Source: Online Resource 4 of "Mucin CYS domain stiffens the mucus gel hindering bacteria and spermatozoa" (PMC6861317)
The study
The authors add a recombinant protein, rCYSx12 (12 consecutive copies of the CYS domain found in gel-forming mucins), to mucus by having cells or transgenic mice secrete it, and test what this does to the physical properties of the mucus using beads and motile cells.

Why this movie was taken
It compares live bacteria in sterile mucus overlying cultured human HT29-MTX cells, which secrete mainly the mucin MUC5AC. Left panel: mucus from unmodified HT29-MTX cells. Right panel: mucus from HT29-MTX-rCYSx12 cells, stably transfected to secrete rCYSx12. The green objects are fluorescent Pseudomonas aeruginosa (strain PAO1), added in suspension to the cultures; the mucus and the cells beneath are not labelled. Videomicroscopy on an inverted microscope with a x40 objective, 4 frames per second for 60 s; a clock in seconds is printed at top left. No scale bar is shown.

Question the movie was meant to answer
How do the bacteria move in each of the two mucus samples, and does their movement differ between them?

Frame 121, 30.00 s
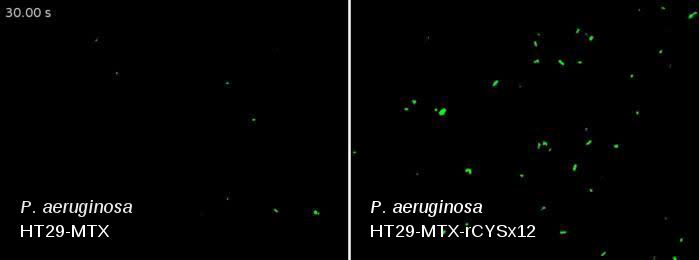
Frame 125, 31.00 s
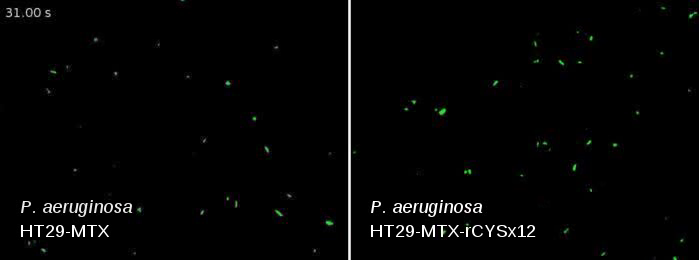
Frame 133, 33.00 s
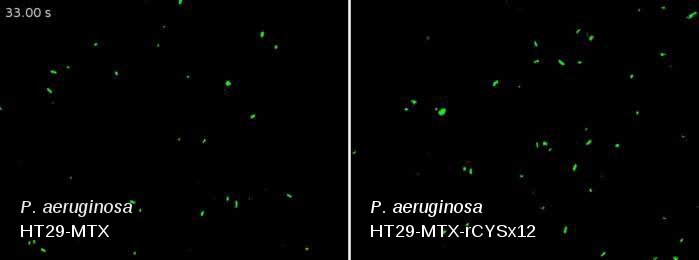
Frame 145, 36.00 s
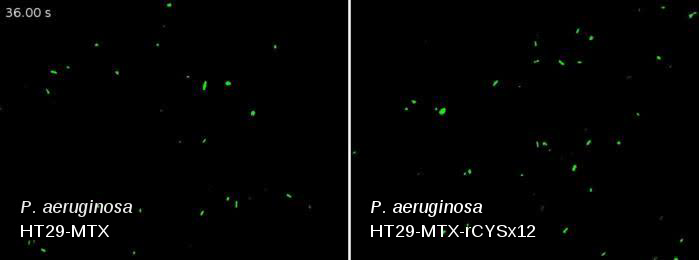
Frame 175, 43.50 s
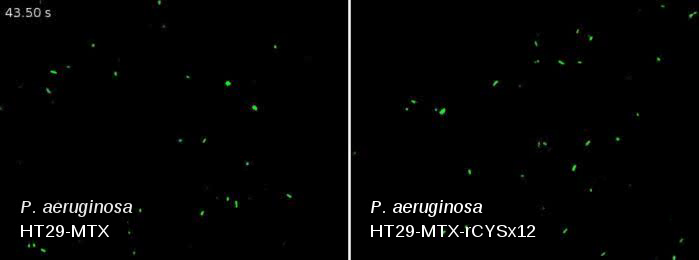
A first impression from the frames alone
Dimming spares mobile and rotating cells, so held and swimming cells may lie at different depths. Seen: the dimming is not uniform. At 30.75–31.00 s the swimmers right of centre and at lower right are bright while the long-held rods beside them are dull or nearly lost. At 37.50 s the incoming swimmer stays brighter than the held rod next to it. At 54.25–54.75 s the rotating cell right of centre outshines the normally brighter fixed round cell. An even fall in illumination would dim all cells in proportion. Inference: a focus excursion acts as an accidental depth section. Held cells drop out together, as if near one plane, perhaps a surface or a dense gel layer, while mobile cells sit at another depth. The held/mobile split would then partly reflect which layer a cell is in rather than how mucus resists it, which bears directly on the comparison. My notes read these episodes only as cells dimming together. Caveat: video compression may under-code static, dim blocks.

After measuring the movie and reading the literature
Brightness dips dim many swimming bacteria too
When one half of the movie briefly darkens, bacteria fade unevenly and a few bright moving ones stand out, but many swimming bacteria fade or vanish as well, so the dips do not show that stuck and swimming bacteria lie at different depths.

The first reader saw the unmodified-mucus panel darken, thought swimming and turning bacteria stayed bright while stuck ones faded, and suggested that the groups lie at different depths. If so, the paper's comparison of motility would partly compare layers. The deciding measurements, raw intensities and z-stacks, cannot be made from this file.

The darkening is real and uneven. Stuck cells' median signal falls to zero at 30.00 s, about 0.7 at 37.5 s and 0.04 at 54.25 s, with a fourth dip at 0.50 s. The right panel lacks the three deep dips. The named cells stand out as described: two swimmers keep 0.67 and 0.56 of their light at 30.00 s, more than any stuck cell, and the turning cell stays bright in all four dips.

The generalisation to mobile cells fails. In 7 of 15 mobile readings the cell fell to nothing, three of them beside the two bright swimmers in time. Leaving the turning cell out, 8 of 15 mobile and 21 of 50 stuck readings keep over a fifth of their light, and 7 of 15 mobile cells beat stuck cells of equal brightness. This does not prove equality: the interval for the difference runs from -0.11 to 0.25. Counting the turning cell as mobile, as the first reader did, gives a difference (p=0.011-0.020), but it is one bright cell counted four times, and brightness matching leaves 10 of 19.

Outside the dips, stuck cells flicker together, with none moving oppositely, and mobile counts follow them in both panels, also with often-occupied sites removed, though a strict flux version on the left was not significant. Nothing appears or brightens only in a dip, as might be expected if focus moved into another populated layer.

The same stuck cells survive successive dips (rank correlation 0.88, 14 cells). I infer that survival depends on the individual cell's brightness, shape or own depth, seen through a black cut-off and lossy coding. Measured brightness explains this only loosely. Spots shrink rather than spread, favouring loss of light over blur without excluding blur; slow recovery after 30 s looks like refocusing, while one-frame recovery at 54.5 s does not. The trigger is untested.

The paper, in the parts read and in all four figures, mentions neither the dips nor the focal depth for bacteria, and pools tracks in Fig. 2. Four of eight panels in four other movies could be judged and showed no comparable mid-run dip. Layering remains possible, but these dips do not show it: an imaging artefact of low interest.

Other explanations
1) Focus excursion with held and mobile cells in different planes (the reader's claim): about 10%. For: two swimmers at 30 s; the turning cell in 4 of 4 dips; p=0.011-0.020 if the turning cell is counted as mobile. Against: 7 of 15 mobile readings fall to 0, brightness-matched comparison is even (7 of 15), mobile counts rise and fall with held brightness, nothing newly revealed.
2) Focus excursion with cells at assorted depths unrelated to motility: about 30%. For: stable survival order across dips; slow recovery after 30 s. Against: no cell brightens; one-frame recovery at 54.5 s.
3) Pure codec under-coding of static blocks: about 5% as sole cause. For: grey, blocky dim cells. Against: moving cells vanish too, and a skipped block would keep its old bright value. It probably distorts the ratios.
4) Uneven illumination: contributory at most. A left-right trend at 121 (rho 0.57, p 0.025, uncorrected) is inconsistent between dips.

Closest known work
Nearest, opened in passages: PMC5472168 (BaSiC): frame-to-frame background variation and shading skew single-cell intensities in time-lapse movies. Same: a common-mode change that must be corrected before comparing cells. Differs: additive background, not cells dropping below a cut-off. What is left as new: only a local caution about this movie.
PMC7820011 (PAO1 near a wall, light sheet; opened, passages): swimming differs within 5 um of a wall. Same: strain, depth matters. Differs: real 3D data, no mucus.
PMC6609767 (bacteria in cervical mucus; opened, passages): some bacteria trapped in place, more likely in very shallow films. Same: held and swimming cells coexist. Differs: species and geometry, no depth inference from dimming.
PMC3909247 and PMC13188907 (3D tracking of P. aeruginosa): search abstracts only, not opened.

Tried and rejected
Peak-luma ratios: contaminated by clock and label pixels, replaced by masked 9x9 flux. Opposite-sign held cells as a focus sign: none, but this cannot exclude held cells sharing one plane, so mobile cells were tested against the held mode. A check's mobile count could include flickering held cells: repeated with persistent sites removed. A check's comparison (15 against 54, p=0.66) had the turning cell among the held cells, which favoured my reading: repeated without it and with it on the mobile side. The (166,4) cell was lost from the frame-151 list by the edge mask, so that zero is not used. Green clipping at 255 rejected for the left panel: maximum 237.

